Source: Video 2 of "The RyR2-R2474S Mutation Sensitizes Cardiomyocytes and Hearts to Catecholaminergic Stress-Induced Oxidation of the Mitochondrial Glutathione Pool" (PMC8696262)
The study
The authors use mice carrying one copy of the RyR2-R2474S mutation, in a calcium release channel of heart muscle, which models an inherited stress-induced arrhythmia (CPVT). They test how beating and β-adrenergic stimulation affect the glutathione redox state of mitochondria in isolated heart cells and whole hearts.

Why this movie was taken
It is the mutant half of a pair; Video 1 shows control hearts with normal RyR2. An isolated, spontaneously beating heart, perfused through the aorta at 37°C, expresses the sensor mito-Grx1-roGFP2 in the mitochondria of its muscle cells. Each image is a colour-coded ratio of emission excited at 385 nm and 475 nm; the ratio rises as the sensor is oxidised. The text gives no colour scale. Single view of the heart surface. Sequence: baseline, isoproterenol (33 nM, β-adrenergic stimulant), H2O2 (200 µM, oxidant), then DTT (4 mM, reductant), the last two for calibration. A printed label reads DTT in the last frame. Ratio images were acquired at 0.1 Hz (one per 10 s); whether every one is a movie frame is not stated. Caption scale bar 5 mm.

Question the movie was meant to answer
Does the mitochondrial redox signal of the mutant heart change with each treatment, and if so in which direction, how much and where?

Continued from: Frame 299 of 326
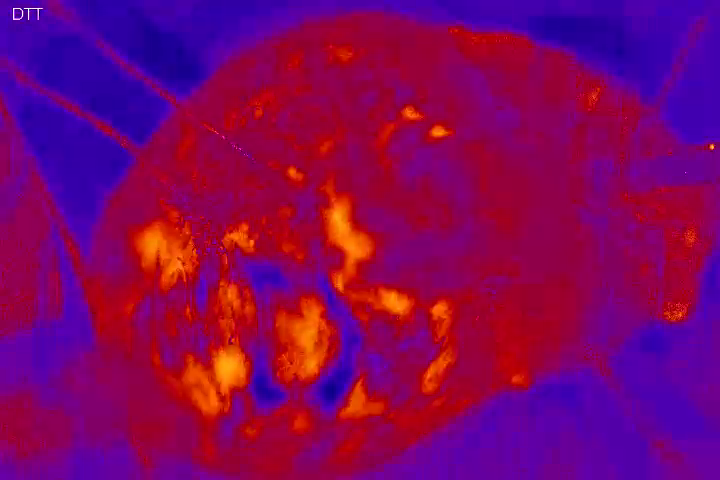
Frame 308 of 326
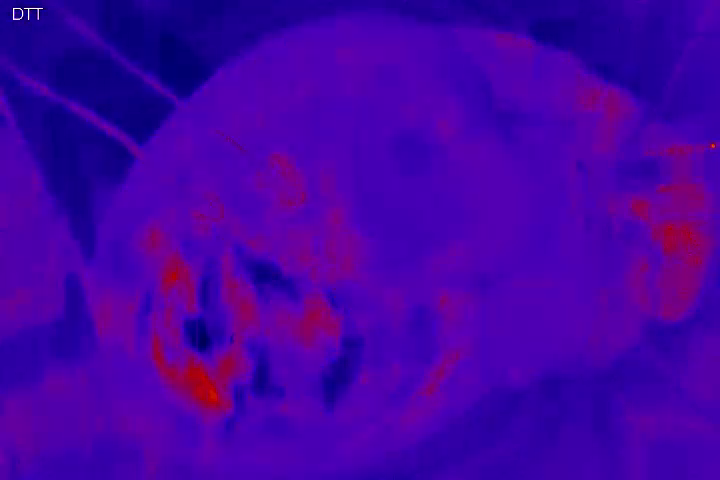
The mutant heart's sensor is now approaching its reduced limit under DTT. The central-wall ratio falls more slowly than before, passing below its late isoproterenol level at about 300, keeps dropping to 305, then changes little by 308. It now sits about a third below that isoproterenol level on the colour scale. Much of the muscle's sensor was therefore probably partly oxidised then, with room to move either way, although the bath's smaller fall and the lack of a full plateau limit this comparison.

The late-responding islands shrink and fade in turn: the small upper patches first, then the strip and the island between the low bands, while the muscle around the former wire contacts stays highest. This fits slow DTT entry into poorly perfused or injured wall, and argues against a fixed sensor fault in most of them.

Within that apical muscle, a compact spot emerges by 302–303 and drops below its reduced neighbours, as the low bands do; lost sensor signal is likelier than extra reduction. Tissue near the cannula now exceeds the ventricle, perhaps from slower delivery or sparse sensor. No beating is evident.

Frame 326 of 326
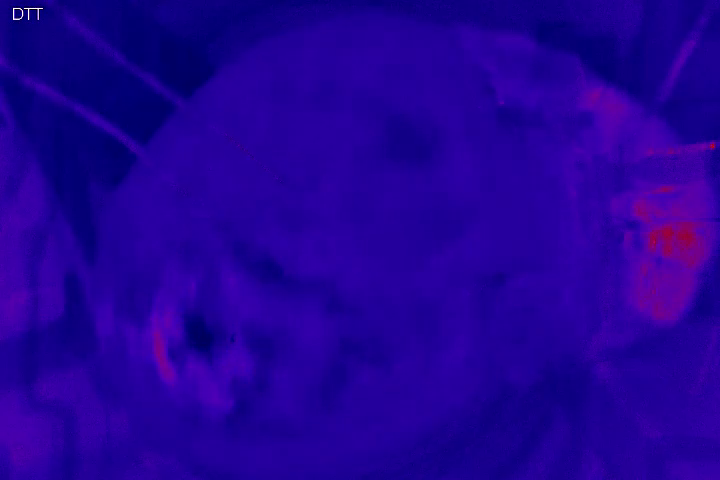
DTT has now brought the sensor close to its reduced limit across the mutant heart. The central wall falls further through about 317, then flattens to 326, so I called the approach to a plateau too early at 308. The bath falls too at 311 and brightens briefly at 314, so part of these small steps is background.

The late muscle follows in order: the island between the low bands fades into its surroundings by about 320, and the apical muscle shrinks to a thin raised rim. This supports slow DTT delivery, although that rim could still be injured tissue. The low bands and compact apical spot stay lowest, as sensor-poor tissue would. Tissue near the cannula falls only slightly and may hold little sensor-bearing muscle.

Taken together, H2O2 and DTT moved this heart's signal broadly and in opposite directions. Around isoproterenol it showed only a small, temporary rise, then a lower level, and a late patchy rise confounded by motion. If the colour scale is linear, the late-isoproterenol wall lay about a fifth of the way from the DTT floor to the H2O2 peak, so the muscle kept reserve both ways. Whether the mutation matters needs the control heart. No beating is evident.

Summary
In this perfused mutant heart, RyR2 calcium release drives beating, and mitochondria supply ATP while NADPH keeps matrix glutathione reduced against peroxide. Grx1 couples that pool to roGFP2. Before any label, the ventricular ratio started high, fell by about 30% by frames 25–28 and stayed near there through 64, apart from brief flickers. It rose about 15% from 65, around the ISO 30 nM label (70), held most of that to 111, and was back near the earlier level by 114–119 as the ventricle drew in. Alternating bright rims (113–132) marked a swinging heart. The ratio fell again at 140–149 as the heart enlarged and motion softened. It stayed low under 100 nM (label 154), with some patches rising at 211–217. A broad rise began at 235, before the H2O2 label at 244, and peaked near 283–285. Coarse motion faded by 239–240. DTT, labelled at 281, visibly lowered the ratio from about 289–291, most steeply at 296–299, with a near-plateau by 317–326; the apical muscle responded last. Exact times are uncertain because the frame interval is not confirmed.

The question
H2O2 and DTT are clear: peroxide raised the ratio across nearly the whole ventricle and into the base, and DTT lowered it to near the bath's level. Isoproterenol produced no sustained wall-wide oxidation: a small temporary rise, strongest beside the wire tips, then a fall and a late patchy rise, all partly confounded by motion. If the colour scale is linear, the early rise was about a tenth of the gap between the level just before it and the H2O2 peak, and the late-isoproterenol level lay about a fifth of the way from the DTT floor to that peak.

The control heart in Video 1 differs: about 14 frames after its ISO 30 nM label, its ratio rose evenly across the ventricle, by about half of its own baseline-to-H2O2 gap, and stayed up through 100 nM. So this mutant heart shows a smaller and less durable response than that control. One heart each, an unsettled mutant baseline and different colour scales mean this cannot be assigned to the mutation. Labels may also not mark arrival: H2O2 acted about nine frames before its label here but about twelve after it in the control.

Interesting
Muscle at the wire contacts rose sharply from about frame 64, stayed high, moved with the tissue and was among the last to respond to DTT. Local injury or poor perfusion is likely (moderate confidence), though altered sensor signal could contribute. Test by moving the contacts, perfusing a coronary flow tracer and staining for viability.

Mechanical state and ratio changed together. The ratio fell as the ventricle drew in (111–119) and again as it enlarged (140–149), and motion faded as the ratio rose (238–240). These mixed pairings suggest size and motion do not simply set the ratio. Peroxide may have impaired contraction (moderate to low confidence). Test with ventricular pressure and ECG recording, pacing, and imaging during a myosin inhibitor.

Bubble-like bodies appeared from about 240, multiplied under H2O2 and mostly cleared at 291–296; the control heart formed them too, so they do not depend on the mutation. Catalase may have made oxygen, which would mean tissue was breaking down the oxidant before it reached some cells (low to moderate confidence). Test with a catalase inhibitor and by measuring effluent peroxide and oxygen.

